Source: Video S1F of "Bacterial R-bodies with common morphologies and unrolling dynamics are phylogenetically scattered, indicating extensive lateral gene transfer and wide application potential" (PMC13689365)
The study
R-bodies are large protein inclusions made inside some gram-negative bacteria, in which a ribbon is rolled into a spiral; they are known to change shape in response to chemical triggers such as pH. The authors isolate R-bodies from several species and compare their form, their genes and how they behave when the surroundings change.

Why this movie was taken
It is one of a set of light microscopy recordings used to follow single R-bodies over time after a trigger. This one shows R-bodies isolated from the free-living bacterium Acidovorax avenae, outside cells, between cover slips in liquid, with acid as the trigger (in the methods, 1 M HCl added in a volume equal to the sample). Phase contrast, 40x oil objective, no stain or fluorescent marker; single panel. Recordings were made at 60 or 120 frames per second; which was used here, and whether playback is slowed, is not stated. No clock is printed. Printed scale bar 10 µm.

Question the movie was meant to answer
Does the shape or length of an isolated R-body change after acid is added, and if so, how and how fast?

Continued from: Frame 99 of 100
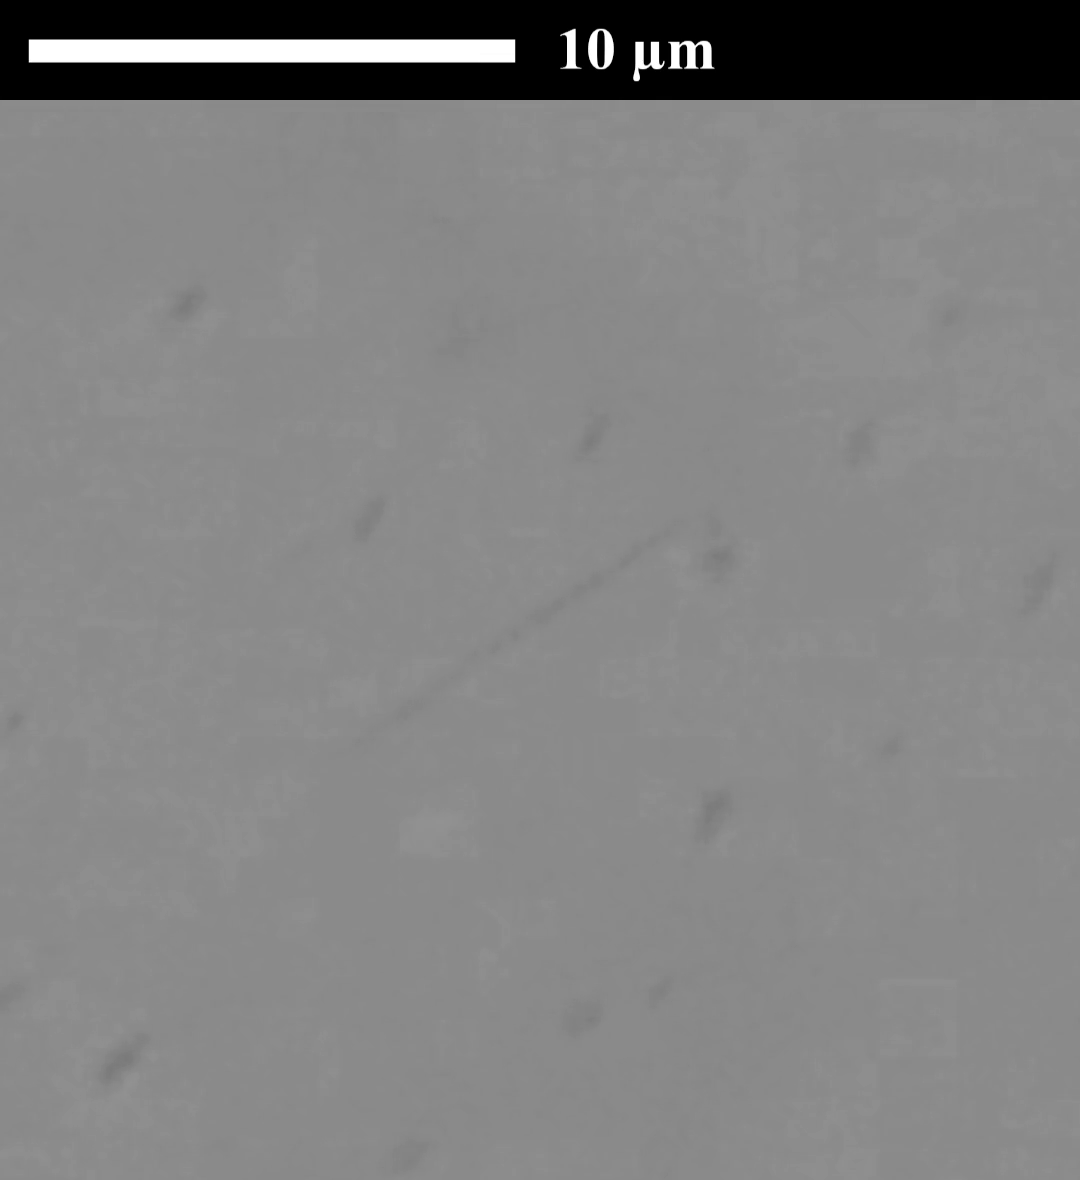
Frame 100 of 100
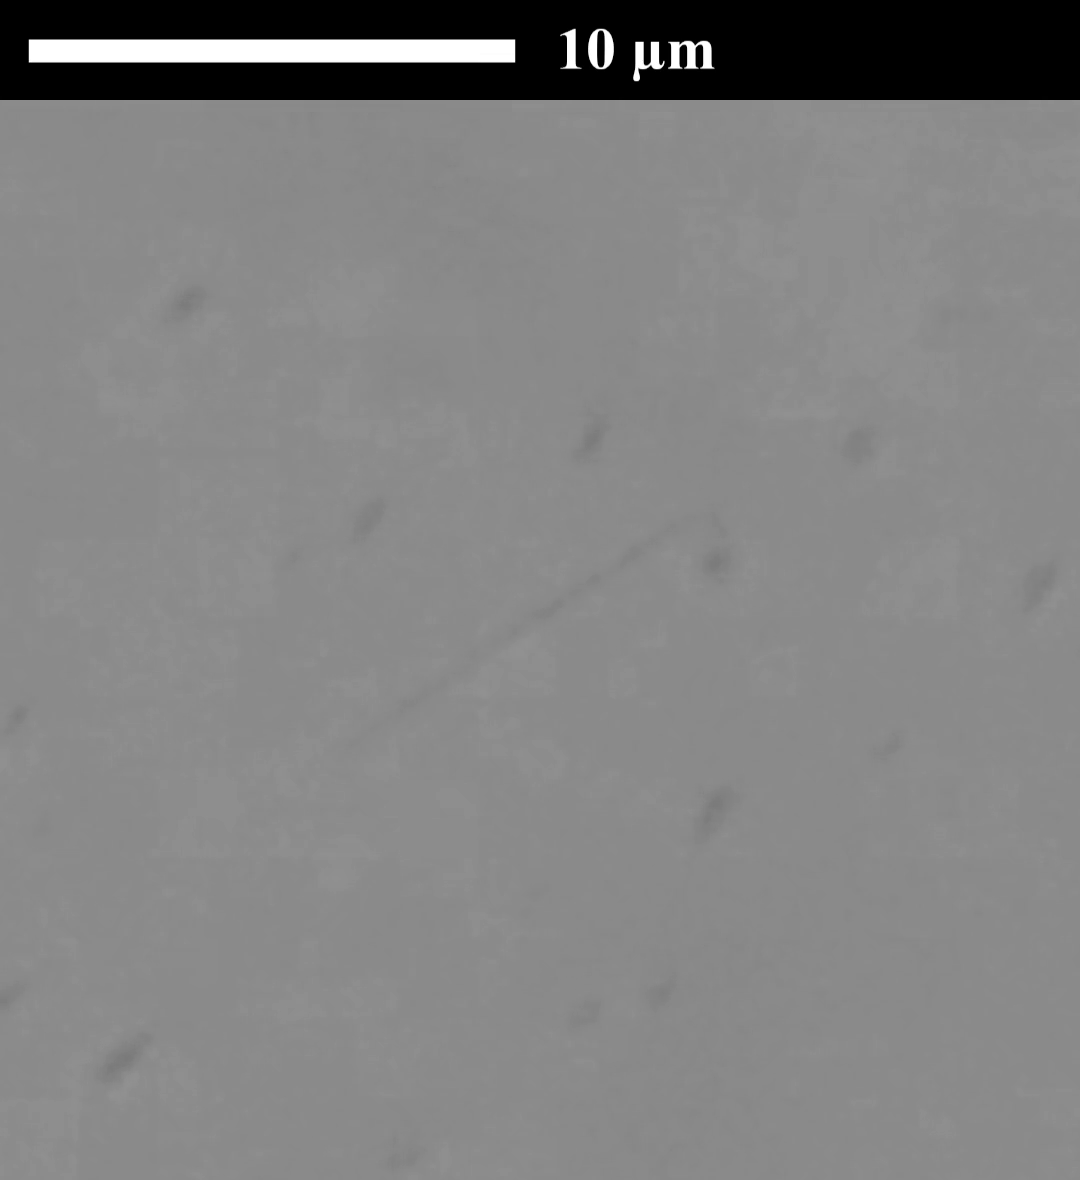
The opened R-body stays extended and held to the last frame, and its upstream end now looks most like a continuous strand arching over toward the right central body. The faint spot beside that body lies between the two as a short hook, although contrast is too low to prove a join. If it is real, the ribbon is flexible at that end and is probably anchored or snagged beside the right central body. That body is unlikely to be the roll itself, because it stayed compact while the left one vanished as the strand grew.

The traceable length is about 9 µm, the same as before within its usual variation, so there is no renewed extension. The blurred drifting body can no longer be followed, leaving flow untested in this last step. The stationary bodies stay compact. The movie therefore ends with one stable, probably unrolled R-body that opened within a few frames and shows no sign of recoil.

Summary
R-bodies are rolled protein ribbons. In *Caedibacter*, acid opens them without ATP by switching the ribbon between two shapes; here they are isolated, so any opening must come from the protein itself or from pulling by flow. In frames 1–12, liquid flow carries two larger bodies, about 2 µm long, out of the field with no clear acid response. From about frame 22 the left body of the central pair grows a tail and fades, and a thin straight strand lengthens downstream from its site: about 3 µm at frame 24, 5 µm at frame 25, 6–6.5 µm at frame 26 and about 8 µm by frames 28–30. The upstream end stays near that site while other bodies drift past. The tip then holds at about 8 µm to frame 100; with a faint upstream hook that emerges as focus improves, the whole strand measures 9–10 µm. It never recoils. After about frame 35 it swings by a few degrees as a nearly straight rod about its upstream end. The other stationary bodies stay compact. If each frame is one camera frame at 60–120 per second, the opening took roughly 0.05–0.13 s, but playback rate is unknown.

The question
Probably yes, for one R-body. A compact body under 1 µm long disappears as a strand about 8 µm long grows from its place in six to eight frames (frames 22–30), then holds that reach for 70 frames. That fits a fast switch to a stable extended form. A filament sliding past is unlikely, because the upstream end stayed put while the tip advanced; loss of focus is unlikely, because neighbours kept their contrast as this body faded. In another recording of this set, from *Pseudomonas chlororaphis*, a compact body is likewise replaced by a strand of about 6 µm within two frames while most neighbours stay compact. Acid arrival cannot be seen and there is no control without acid, and the tip's 1.5–2 µm per frame is close to the speed of the flow, so how far acid or flow drove the opening is unproven. Rate in seconds, ribbon versus tube, and reversal remain unanswered.

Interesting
First, only one body opens while its neighbours stay compact. R-bodies may differ in threshold or competence, or the neighbours may not be R-bodies. Confidence is fairly high for the opening, low for why it is the only one. Stepwise acid with Reb-specific labelling could test this.

Second, the strand pivots by up to about 5–6° with its upstream end nearly fixed and its length unchanged, and that end repeatedly reaches toward a small hook beside the right central body. It therefore seems anchored upstream with a free tip, not stuck along the glass. Confidence is moderate for the pivot, low for what holds it. Reversing or stopping the flow would show whether the strand is stiff or only pulled taut; correlated electron microscopy would show any join.

Third, from about frame 27 to frame 50 the stationary bodies darken together, by about one and a half to two times or more, and new ones become visible in place. A focus shift is the simplest cause. It begins after the strand has started to grow, so it cannot explain the opening, but it does explain the later gain in visible length. Confidence is moderate. Focus-locked imaging and a no-acid control would settle this.

